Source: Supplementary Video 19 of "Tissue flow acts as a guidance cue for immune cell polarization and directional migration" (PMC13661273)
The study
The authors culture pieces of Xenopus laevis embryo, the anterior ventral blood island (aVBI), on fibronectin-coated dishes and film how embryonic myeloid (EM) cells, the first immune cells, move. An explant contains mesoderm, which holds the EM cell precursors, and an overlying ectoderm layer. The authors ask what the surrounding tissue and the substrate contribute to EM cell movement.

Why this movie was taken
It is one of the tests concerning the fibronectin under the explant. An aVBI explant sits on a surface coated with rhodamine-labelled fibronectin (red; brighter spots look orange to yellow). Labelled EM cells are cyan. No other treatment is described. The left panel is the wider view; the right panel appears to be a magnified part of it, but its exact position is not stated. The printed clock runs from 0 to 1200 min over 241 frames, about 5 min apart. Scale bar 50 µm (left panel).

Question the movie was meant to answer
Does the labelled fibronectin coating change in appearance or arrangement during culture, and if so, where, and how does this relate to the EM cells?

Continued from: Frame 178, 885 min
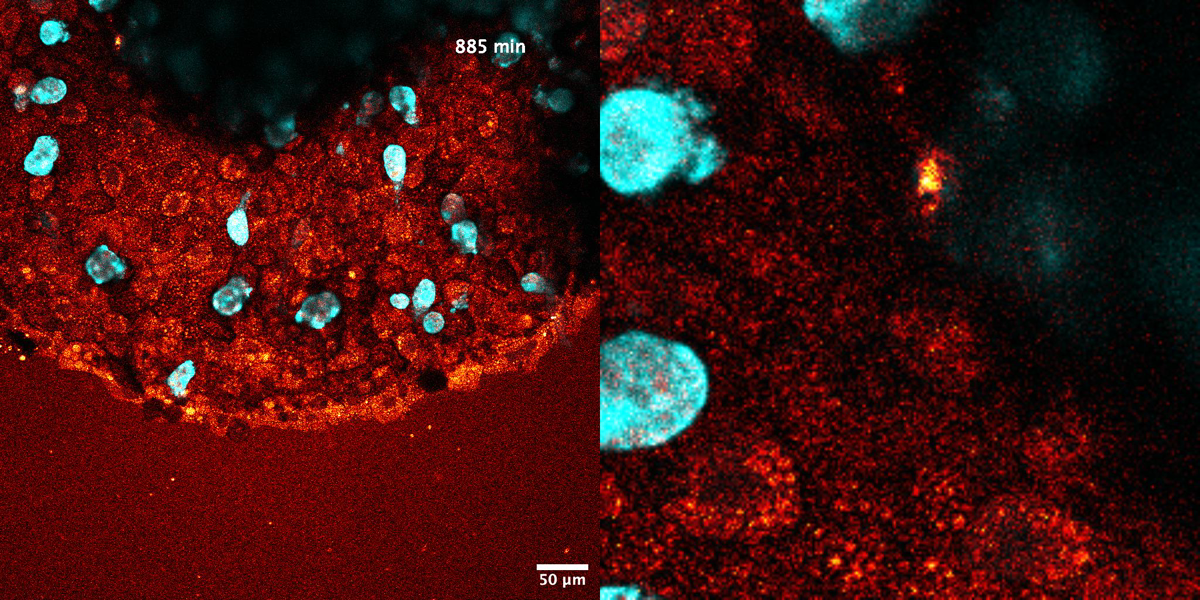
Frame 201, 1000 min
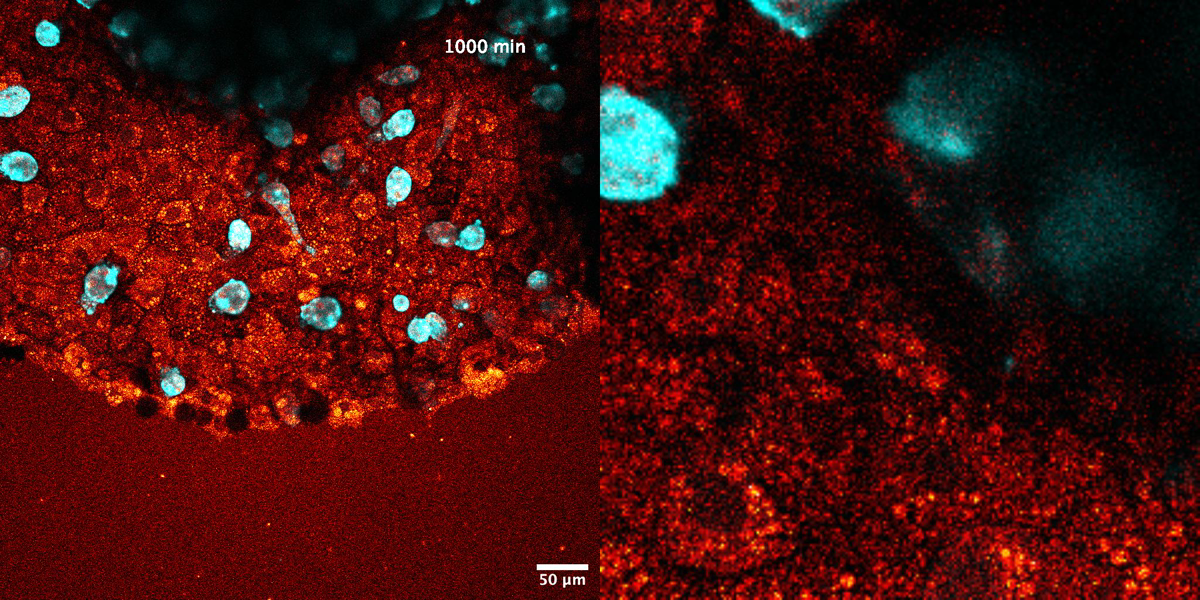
EM cells keep emerging from the inner border, while the fibronectin deposit is spread thin again and stays weak. It remains compact with a short spur at 905 min, loosens into a diffuse patch by 925 min, and lies against an EM-cell lobe that enters view by 940 min. That lobe shrinks to a tip by 960 min. By 1000 min, only a faint streak remains between two dim EM bodies, without the earlier bright recoil. Traction and uptake could both contribute, but the EM bodies are themselves changing depth, so lost fibronectin is not proven. On the opposite flank of the inner border, a second compact fibronectin spot appears from about 895 min. An EM cell lies against it at 945 min and moves on by 970 min, leaving it in place.

Elsewhere, a newly visible EM cell becomes a dumbbell by 980 min and then trails into a process toward the margin, roughly 80 µm long overall, probably squeezing between neighbours. Another cell moves about 25–30 µm sideways, so migration is not purely outward. Most of the margin barely moves, and rounded bodies that exclude the fibronectin label collect along it, perhaps shed or dying cells. The mid-sheet signal looks brighter, but the open coating brightens as well and the two flicker together, so much of this is probably optical rather than new uptake. The coating stays even, without fibrils or cleared tracks.

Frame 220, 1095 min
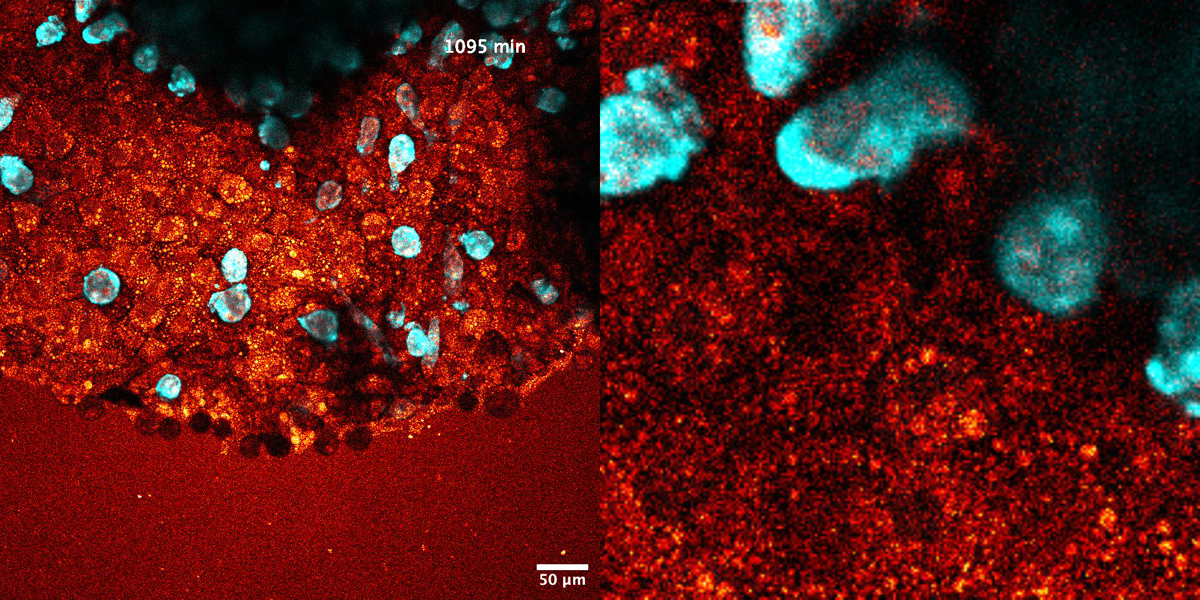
The EM cell beside the arrowed fibronectin deposit probably gathers it again, then turns away from it. The faint streak sharpens by 1030–1040 min, loosens by 1050 min, then tightens into a bright rim along the cell's marginal front by 1065 min. By 1080 min both labels overlap at that tip. The cell then swings its front to the side by 1095 min, and only a faint fibronectin streak remains along the border it leaves. Release or movement out of focus is likely, although partial uptake is possible. The compact spot on the opposite flank persists while EM cells emerge past it.

The trailing EM cell migrates about 130 µm toward the margin as a thin, stretched body. Around it, from about 1050–1060 min, a wide zone of tissue loses fibronectin-channel signal. The zone is much broader than the cell, so local lifting or defocus is likelier than a cleared track. At the free margin, a faintly labelled EM cell pushes small blebs just over the open coating at 1010–1020 min, then stays flattened within the rim, so EM cells can reach the edge without leaving the sheet. A smooth neighbour of the deposit starts blebbing yet barely moves.

The central margin advances 15–30 µm. The open coating stays even but is now about a third brighter, as is the tissue, which points to an optical cause.

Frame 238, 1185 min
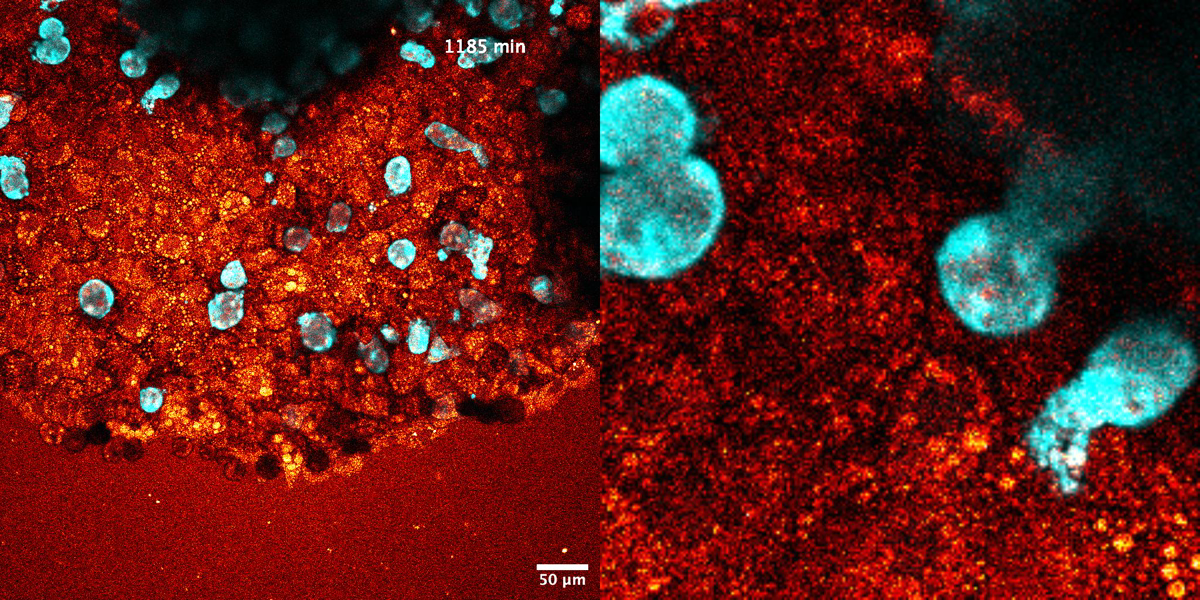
EM cells now meet and settle against one another, while others keep probing. The cell that had turned away from the arrowed deposit squeezes into a dumbbell by 1110 min, reaches a neighbour by 1125 min, then draws in its rear and rounds against it by 1155 min. It travels about 50 µm, too far for tissue drift, and the pair stays in contact, perhaps through adhesion. A nearby EM cell extends, retracts and re-extends a blebbing front; weak fibronectin-channel signal at its tip could be uptake or overlap.

The fibronectin beside the departed cell outlasts it. A faint arc behind the cell's rear at 1100–1110 min tightens into a bright, compact crescent at 1115–1125 min, then relaxes into a streak that persists. This is probably the same deposit, released or left behind rather than taken away, and some other cell or a change in depth must account for the brief compaction. The spot on the opposite flank also persists.

The wide dark zone around the former trailing cell refills largely by 1140 min as that cell shortens, supporting temporary lifting or defocus over fibronectin clearance. The central margin advances about another 25 µm, with more label-excluding rounded bodies along it. The open coating stays even and again brightens together with the tissue, with no persistent cleared EM-cell tracks.

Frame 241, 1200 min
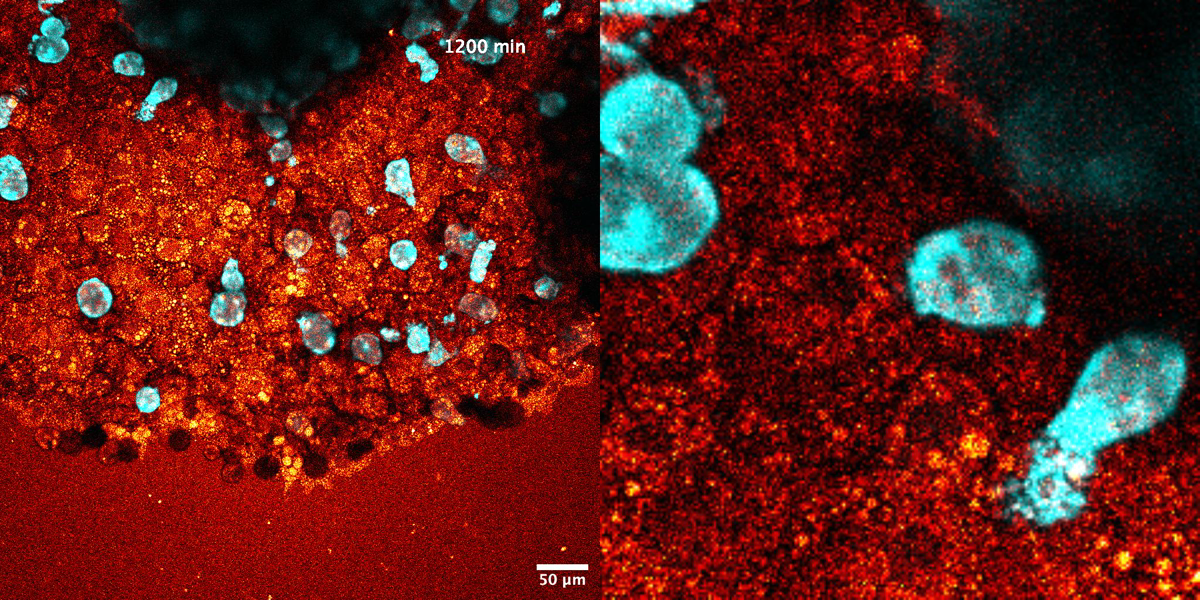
EM cells are still exploring at the end of the movie rather than settling for good. The blebbing cell stretches its front roughly 7–8 µm toward the margin and swells it into a broad, vesicle-rich lobe, probably driven by contractile pressure while its body stays put. The fibronectin-channel spot at its former tip barely moves as the lobe advances past it and now sits at the neck, so the cell may be extending over or gripping a deposit. Internalisation remains possible. Its neighbour turns angular, then broadens and forms a small bleb, shifting only about 5 µm. The earlier pair stays in contact. Nearer the margin, one EM cell extends a tail-like process while another shortens and rounds.

The faint fibronectin streak persists, as does the compact spot on the opposite flank of the inner border. Over the whole culture, fibronectin is rearranged mainly within the spreading tissue, with local, reversible stretching beside EM cells. The open coating never rearranges: it roughly halved in brightness over the first 50 min and has doubled since about 650 min, but evenly and in step with the tissue, so focus or illumination is the likeliest cause. Neither stable fibrils nor lasting EM-cell tracks are established.

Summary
The explant spreads as a sheet on fibronectin, probably by integrin-based traction at its margin, and EM cells later migrate within it. From 0 to 490 min the margin advances about 110 µm. Behind it, initially dark tissue gains fibronectin-channel signal on or in unlabelled cells, and a fibronectin-rich belt lines the edge; mid-sheet signal exceeds that of the open coating by 695 min and is about 1.4 times it by 760 min. EM cells appear at the inner border of this band from about 175 min. They barely move at first, then polarise at about 490 min and migrate toward the margin by 545 min, faster than the sheet. They extend, form dumbbells, bleb, round up and turn, probably as they squeeze between neighbours. From about 510 min, a fibronectin deposit at the inner border, beside EM cells, repeatedly spreads, compacts (695 min) and stretches (740–760 and about 840 min), probably under traction. It is weak by 1000 min, sharpens at 1065–1080 min, and after the EM cell turns away a probable remnant tightens at about 1120 min and persists as a streak. A second compact spot lasts from about 895 min on the opposite flank. The margin pauses from about 760 to 1000 min, then reaches about 200 µm by 1200 min, with EM cells dispersed yet still active.

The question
Partly. The labelled fibronectin does change, mainly within the spreading explant: a marginal belt and cell-sized patches by 490 min, and tissue brighter than the coating by 695–760 min. This starts before EM cells migrate and extends well beyond them, so unlabelled tissue cells probably do most of it. EM cells are linked to local changes at the inner border: the arrowed deposit gathers against a cell at 695 min and is drawn into a strand at 740–760 min. Traction is likely, but uptake and focus changes remain possible. The open coating stays even and does not rearrange; it dims by nearly half in the first 50 min, then doubles from about 650 to 1200 min. The later rise is shared with the tissue, so it is probably optical. The movie does not establish stable fibrils, degradation, lasting EM-cell tracks, or whether rearrangement is needed for movement. Lack of fibrils is weak evidence: elsewhere, visible-light imaging of labelled fibronectin itself inhibited fibril formation [PMC7360794], and fibronectin made by the tissue is invisible here. In a companion movie of this study, an antibody to Xenopus fibronectin shows dense fibrils at the corresponding inner border, where EM cells emerge, so the arrowed deposit may be labelled protein caught in such a matrix.

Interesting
First, EM cells stay within the spread sheet: one reaches the free margin at 1010–1020 min and pushes blebs just over the coating, but none clearly crosses by 1200 min. Tissue may supply confinement, cues or modified matrix. In a companion movie, many EM cells lie beyond the sheet on diluted fibronectin by 1000 min, so coating density, or the smaller sheet it supports, may matter. I am moderately sure. Plating isolated EM cells on fresh coating of several densities, or on coating left after explant removal, would test this.

Second, EM cells alternate between blebbing, rounded and dumbbell forms (490 and 1200 min), and one apparently parts from its front lobe at about 770 min, suggesting contractile squeezing through tissue. I am fairly sure of the shapes, less of the mechanism. Actin and myosin reporters with myosin or Arp2/3 inhibition, ideally restricted to EM cells, could separate bleb-driven from protrusion-driven movement.

Third, unlabelled sheet cells look granular in the fibronectin channel by 1000 min, with some puncta ringing dark centres. This could be endocytosed fibronectin, but yolk autofluorescence or flattening could contribute, and the further brightening by 1200 min does not exceed that of the coating. My confidence in uptake is low to moderate. Unlabelled-coating controls, z-stacks, endosome markers and endocytosis blockade would test it.

